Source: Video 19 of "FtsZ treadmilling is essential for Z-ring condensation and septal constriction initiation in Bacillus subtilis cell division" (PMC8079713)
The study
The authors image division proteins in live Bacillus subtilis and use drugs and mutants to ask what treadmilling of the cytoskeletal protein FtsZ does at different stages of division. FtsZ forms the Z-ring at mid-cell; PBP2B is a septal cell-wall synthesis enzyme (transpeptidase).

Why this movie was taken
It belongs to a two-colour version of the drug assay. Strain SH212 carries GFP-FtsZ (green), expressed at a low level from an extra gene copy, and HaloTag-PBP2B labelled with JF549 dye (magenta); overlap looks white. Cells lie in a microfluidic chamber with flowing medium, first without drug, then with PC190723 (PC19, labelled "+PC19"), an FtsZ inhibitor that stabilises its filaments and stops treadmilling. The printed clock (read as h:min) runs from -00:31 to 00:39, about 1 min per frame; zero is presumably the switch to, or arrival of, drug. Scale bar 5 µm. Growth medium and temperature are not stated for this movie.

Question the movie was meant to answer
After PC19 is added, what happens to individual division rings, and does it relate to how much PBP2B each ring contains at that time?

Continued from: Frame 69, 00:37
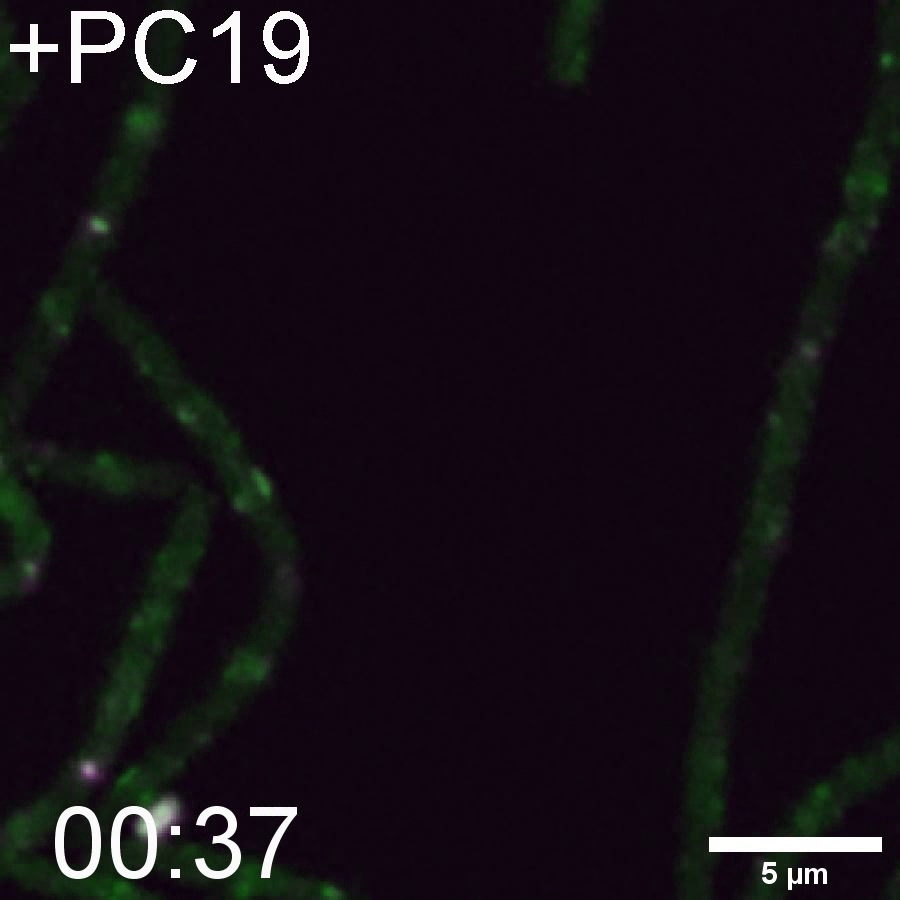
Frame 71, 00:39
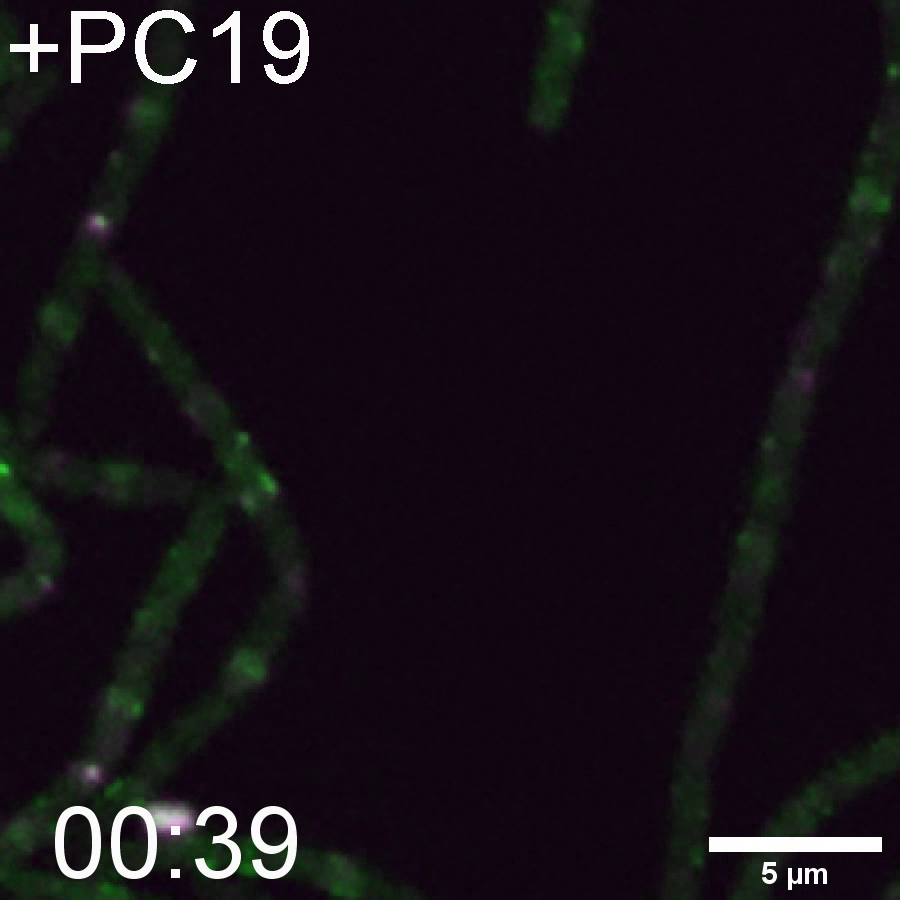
FtsZ is still making new assemblies after 39 minutes of PC19, and none matures within view. In the straight cell after the bend, GFP-FtsZ gathers within about a minute into paired edge spots near one end, without a matching PBP2B band, so local condensation still happens. On the curved chain, the one-edge streak becomes a broader patch, then spots offset along the cell. The formerly circled cell regains only a faint patch about 5 µm from its septum. The compact PBP2B-rich septa still present keep both proteins, so their completion is not seen.

Across the movie, rings richest in PBP2B when PC19 arrived closed fastest and released FtsZ and then PBP2B, whereas the circled, PBP2B-poor site dispersed as its cell elongated. Rings with intermediate PBP2B narrowed more slowly: the lower-chain one over about 25 minutes, the one beyond the bend until it left view, and the upper-chain one from about 00:09 to 00:33. PBP2B level therefore probably marks a graded transition. This fits treadmilling being needed to build a synthesis-ready ring but dispensable afterwards, though the sites are few and treadmilling itself was not resolved.

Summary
*Bacillus subtilis* divides by condensing FtsZ into a mid-cell ring, which recruits PBP2B to build the septum. Before drug, GFP-FtsZ haze became narrow bands, and at the end-cell ring (formed by -00:20) PBP2B rose from about -00:13 and was clear at both edges by -00:09. The mature upper ring became compact by -00:16, lost FtsZ by -00:11, then released PBP2B by about -00:07. New rings began before older septa finished.

Within about three minutes of PC19, GFP-FtsZ gathered into scattered foci and misaligned bands, whose number levelled off by about 00:09. Rings already constricting kept closing: two were compact by 00:09 and faded between about 00:15 and 00:24. Rings with less PBP2B narrowed more slowly. The circled, PBP2B-poor assembly flickered and dispersed by about 00:21. Elongation slowed from a doubling time near 21 minutes before drug to about 40 in the first nine minutes, then recovered to about 28 in the circled cell (10.5 to 15 µm, 00:09-00:24). Growth therefore continued while new division stalled; what slowed it is unknown.

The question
Largely answered for a few rings. PBP2B at drug arrival ordered their fates. The two richest rings, already narrowing at -00:02, closed at about 28 nm/min in spot separation, against 30-40 nm/min at two septa before drug. The lower-chain ring narrowed from about 0.8 µm to a focus by 00:28, near 20 nm/min. The ring beyond the bend narrowed at about 14 nm/min until it left view at 00:19. The upper-chain ring, which held a trace of PBP2B at -00:02 and gained more by 00:03, began to narrow only around 00:09, at about 11 nm/min, and was compact by 00:33. The circled site, with about a third of that ring's PBP2B, dispersed (compare 00:09 and 00:24), and later FtsZ assemblies also failed through 00:39. Other work that depleted FtsZ found the same divide: early rings fell apart, rings with substantial PBP2B finished [PMC7921118]. Here the brightest PBP2B was clipped, small separations are near the resolution limit, and treadmilling and septum closure were not directly seen.

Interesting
1. FtsZ leaves closing septa minutes before PBP2B, with and without PC19. Its departure may not need treadmilling, and PBP2B may finish the wall alone. I am fairly sure of the order, not the mechanism. Vertically oriented cells with a membrane dye would relate each departure to septum diameter.

2. FtsZ assemblies still gather, shift and disperse within minutes under PC19. Filaments may detach and reattach, or inhibition may be incomplete. The rearrangement is clear, though focus contributes; its cause is uncertain. Fast TIRF imaging, single-molecule lifetimes and a PC19 dose series could distinguish these.

3. Closing pace under PC19 followed PBP2B level, and the slowest ring kept narrowing while its PBP2B overlap faded and returned. The number of working synthases may set the rate once treadmilling stops, or ring age may set both. PBP2B itself moves more slowly when PC19 stops treadmilling [PMC10994842], and elongation also slowed here. Confidence is low, from five rings. Titrating PBP2B expression and measuring PBP2B per ring at drug arrival against constriction rate would test it.

